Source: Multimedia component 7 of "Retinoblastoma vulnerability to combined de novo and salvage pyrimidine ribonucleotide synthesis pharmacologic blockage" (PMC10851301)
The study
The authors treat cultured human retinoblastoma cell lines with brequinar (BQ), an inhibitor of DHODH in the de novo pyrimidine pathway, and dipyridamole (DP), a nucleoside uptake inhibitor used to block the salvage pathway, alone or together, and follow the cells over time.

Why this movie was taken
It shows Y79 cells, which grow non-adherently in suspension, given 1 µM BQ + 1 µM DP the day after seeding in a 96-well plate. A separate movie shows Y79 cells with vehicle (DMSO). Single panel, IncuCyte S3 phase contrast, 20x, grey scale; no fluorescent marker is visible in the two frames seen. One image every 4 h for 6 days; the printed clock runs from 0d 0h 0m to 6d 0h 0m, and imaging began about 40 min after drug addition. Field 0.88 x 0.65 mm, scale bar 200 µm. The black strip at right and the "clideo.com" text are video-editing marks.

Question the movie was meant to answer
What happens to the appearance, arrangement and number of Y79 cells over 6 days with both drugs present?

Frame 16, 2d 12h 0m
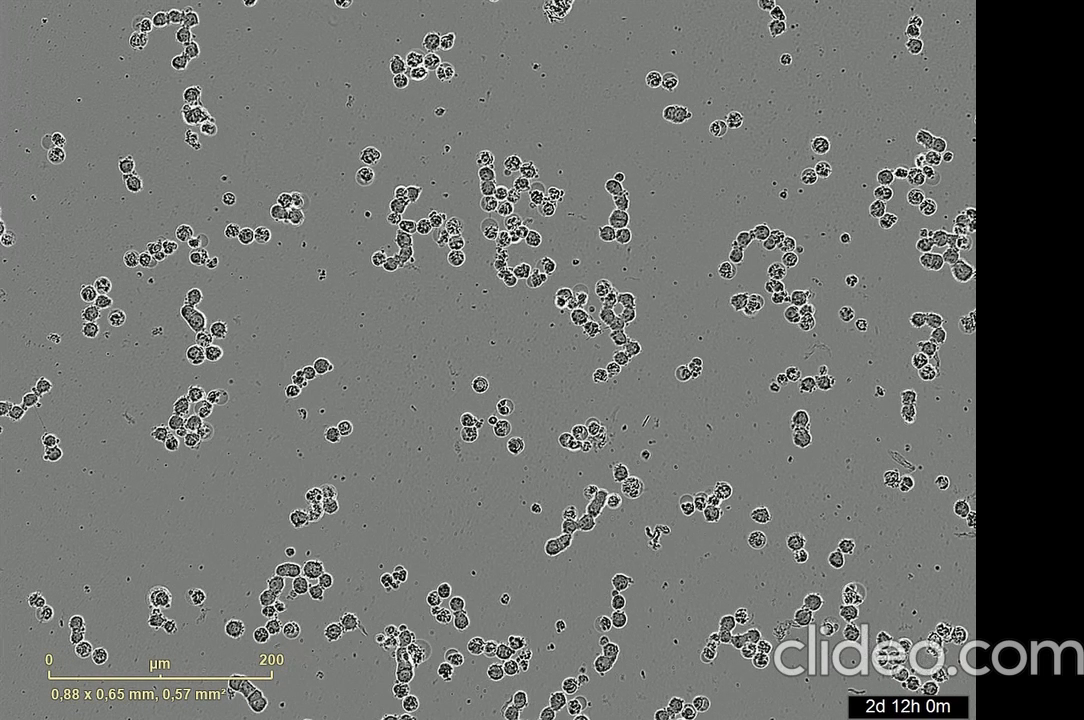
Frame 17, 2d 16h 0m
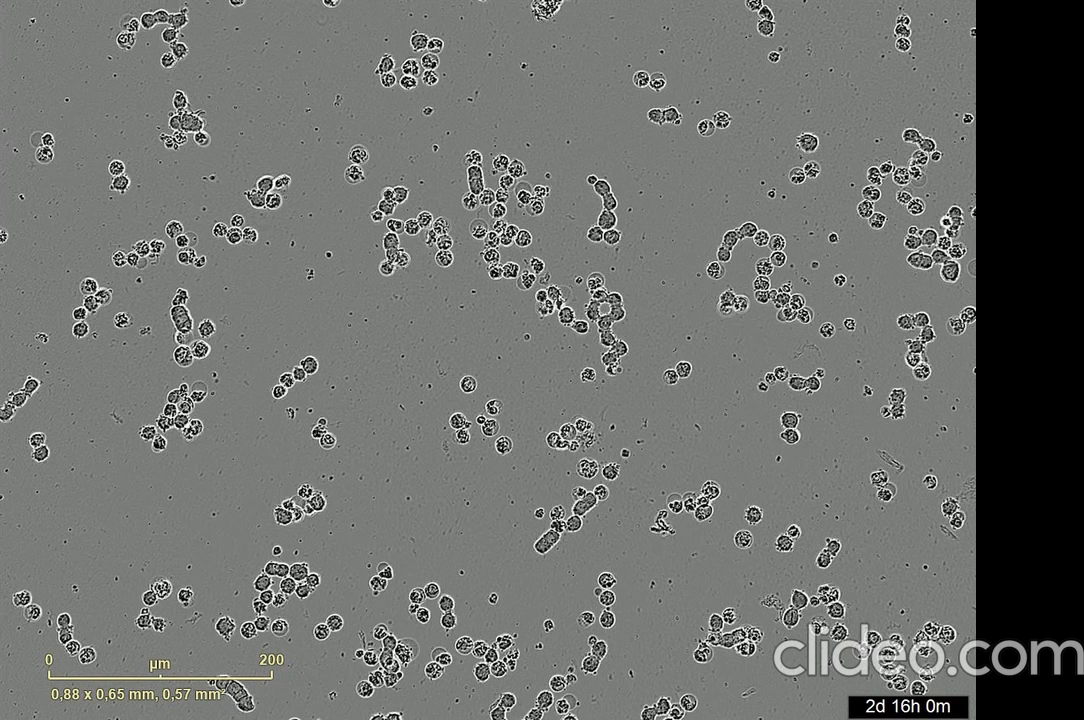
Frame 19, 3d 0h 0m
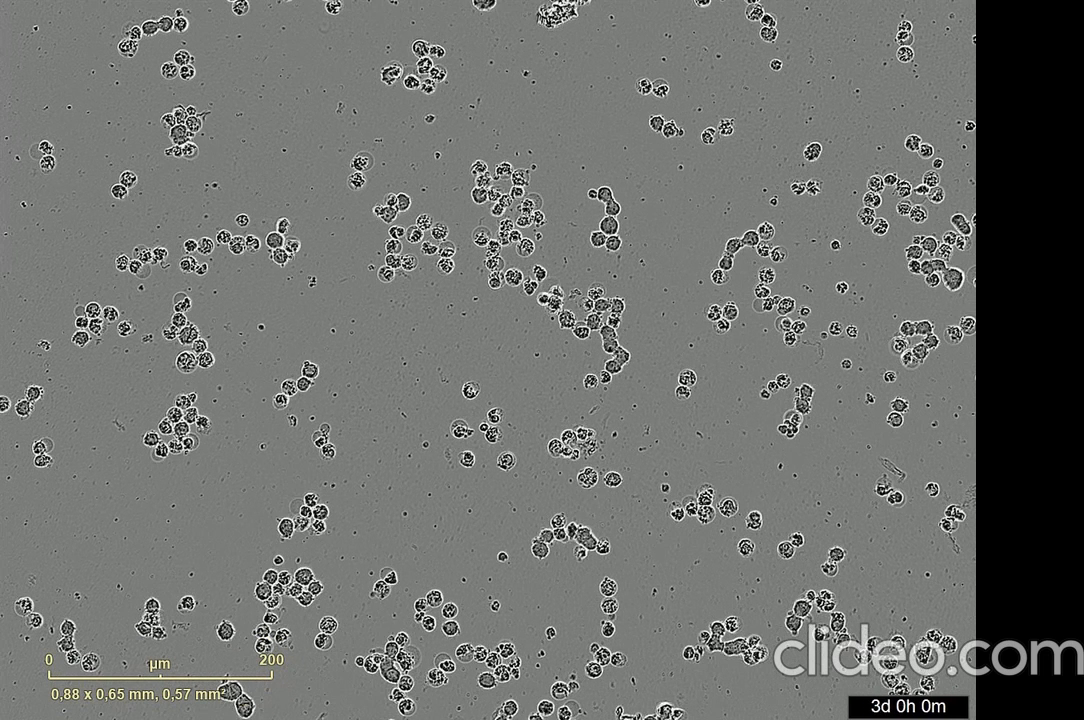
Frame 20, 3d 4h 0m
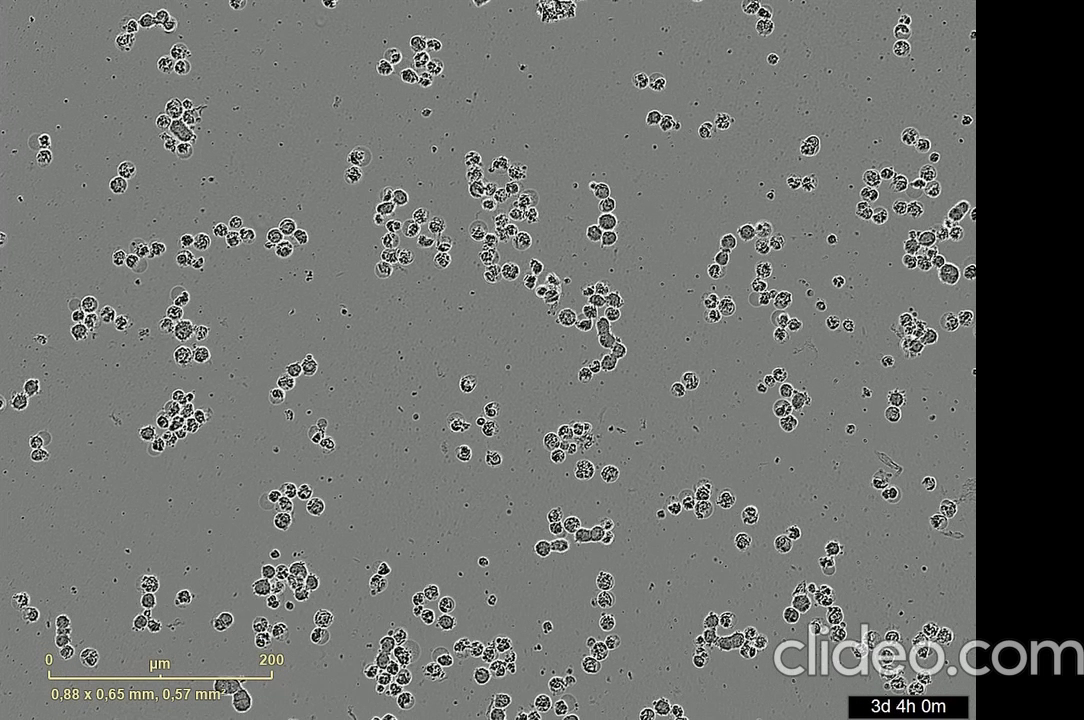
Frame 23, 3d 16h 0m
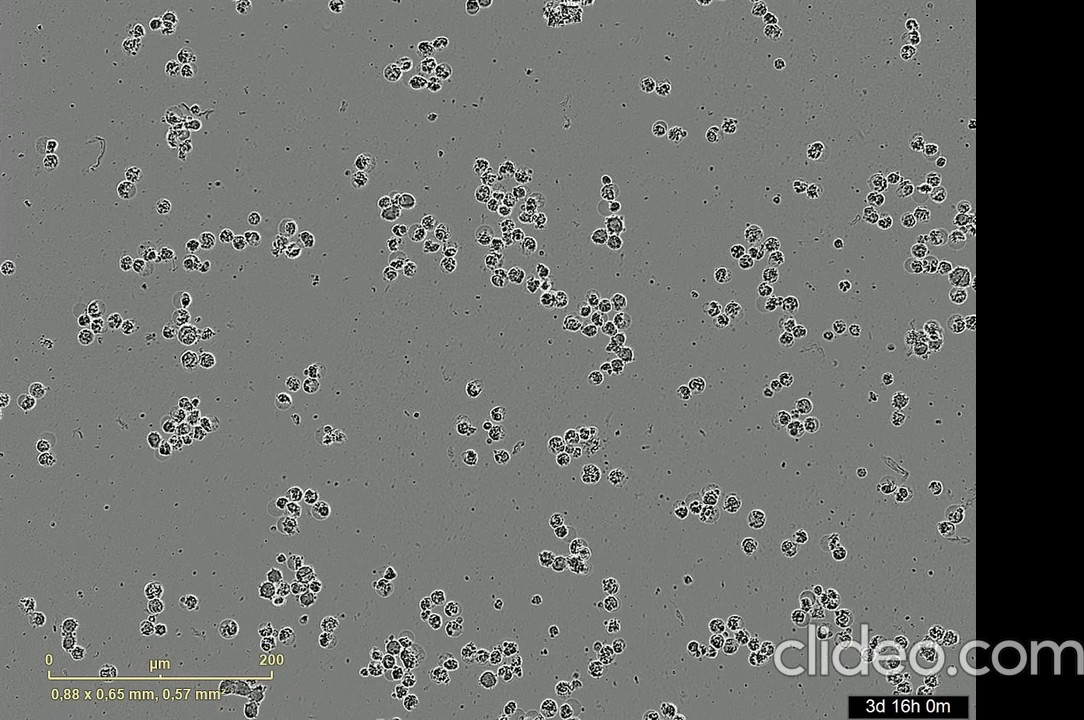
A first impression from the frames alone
Rare holdout cells roughen and smooth repeatedly for days, with a dark line that returns without division. Seen: a few large cells stay evenly grey or bright-rimmed long after most are coarse. The trio's large cell shows a dark band at 2d 12h, around 3d 8h, 4d 0h, 5d 12h and 6d 0h without producing daughters, and the right-edge cell becomes knobbly and then smooth again. Inference: these may be arrested cells with a working cortex, perhaps binucleate or polyploid after failed cytokinesis, or cells trying mitosis repeatedly. A cell rotating with a fold, lobed nucleus or vacuole would explain the band more simply. The trio is what remains of one chain, so shared ancestry or protective contact is possible.

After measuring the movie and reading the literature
Nine treated cells stay active for days
In a field of retinoblastoma cells starved of nucleotide building blocks by two drugs, about nine of some 266 detected objects still changed from image to image while sampled neighbours were nearly frozen, and in three of the nine a dark line came and went without division, which looks more like an internal cleft or fold than repeated division, although no marker proves it.

No marker, fast imaging or washout exists for these cells, so whether they are alive and what the line is remain untested. What can be tested is whether they differ from their neighbours, and they do, with overlap.

Nine cells were picked by eye at 4d 12h, from 266 detected objects that include debris. All nine were then measured. Their best match to the next frame was mostly 0.45-0.75, against a median of 0.90 in 15 coarse cells of the same field, where one cell averaged 0.51 and the 5th percentile was 0.61. The ninth cell, in a clump, tracked badly. In three cells roughening and later smoothing are clear; another became coarse by about 5d 8h. The trio gained no cell from frame 24 onward.

A dark line is visible in three of nine. In the trio's large cell it appears in seven of 25 frames at varied angles; in the lower-left cell it holds for three consecutive frames and returns. Against it, four of 26 control cells reached comparable line scores. The holdouts are not securely 'large': diameters of 12.0-14.6 um overlap the coarse range of 9.0-14.8 um.

Repeated mitosis is unlikely: no division follows, and cells accumulate in S phase. A cleft between nuclei or lobes, or a fold, seen edge-on, fits best. Two pressed cells, or a chance texture, remain possible.

The source makes the survivors less surprising. Its live/dead assay leaves about 2-3% of treated Y79 live at six days, close to nine of 266 here. It does not follow them in the passages I read, which describe rounding, condensation and death. Yet the enlarged inset of Supplementary Fig. 7B appears to show this trio with its banded cell. Whole-field matching was a weaker test and did not set the trio apart sharply.

In the Weri-Rb1 treated movie one cell stays knobbly to 5d 16h and then turns coarse, with no line; that is a partial echo, and it also suits plain late death.

Large multinucleate Y79 cells after failed cytokinesis are known, as are dormant giant cells after therapy. What remains new is a description of nine residual cells in one field. Nuclear stain, the paper's own YOYO-3 and caspase images of these cells, and washout with uridine would decide it. Interest is modest.

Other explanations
1. Repeated or arrested mitosis (0.1). For: a straight dark band in a rounded cell at frames 16, 21, 34. Against: seven line frames over 3.5 days without division in the trio; LL1's line seen in a blebbed cell; cells accumulate in S phase, few in G2-M (Fig. 4B). Line frequency in cells about to divide was not obtained from DMSO.
2. Two pressed cells with their contact plane edge-on, or cell in cell (0.15). For: Y79 chains are compact with faint borders. Against: near-round outline without a constant notch. Not excluded.
3. Chance line from texture (0.15). For: 4 of 26 control cells scored 47 or more. Against: line frames stand out from the same cell's other frames, and LL1 shows it in three consecutive frames.
4. For the activity: slow death with passive drift or focus change (0.2). For: blebbing and shrinkage, LL2 and the Weri cell end coarse, LM tracking is poor. Against: trio and LL1 smooth again and keep changing for 2-3 days beside static neighbours in the same focus.

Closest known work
PMC10851301 (opened, in part): the source; the live residue is plotted and the trio pictured, neither discussed as holdouts in the passages read.
PMC4049663 (opened, keyword passages; nearest on identity): Y79 cells under an ILK inhibitor become large and multinucleate after failed cytokinesis; controls 1.7-3.3% binucleate. Same line; different drug, and no nuclear stain here.
PMC5923373 (opened, keyword passages): review of dormant, viable giant cancer cells after therapy. Same general idea; DNA content here unknown.
PMC8405683 (opened, keyword passages): DHODH inhibitor plus dipyridamole in neuroblastoma; no single-cell holdouts in those passages.
PMC7957697 (title and abstract only): DHODH inhibitor plus dipyridamole in AML; survivors not addressed in the abstract.
Left as new: the day-by-day behaviour of nine residual cells in one field, and a returning line in three of them.

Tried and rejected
Interior standard deviation failed as a smoothness score (lowest values were background or debris), and a simple band score did not separate the holdouts. The continuous-line score still overlaps controls. An automatic line search in DMSO returned mainly borders and debris, and that script printed no scores and no treated-movie picture. Whole-field matching put the trio's large cell only at the 7th to 41st percentile, since debris and badly centred objects also score low. 'Mostly large' was narrowed after measuring all nine. Metaphase arrest rejected as the main reading. Shared ancestry or contact protection is not supported: holdouts lie in several groups, although the trio comes from one small chain present at frame 1.

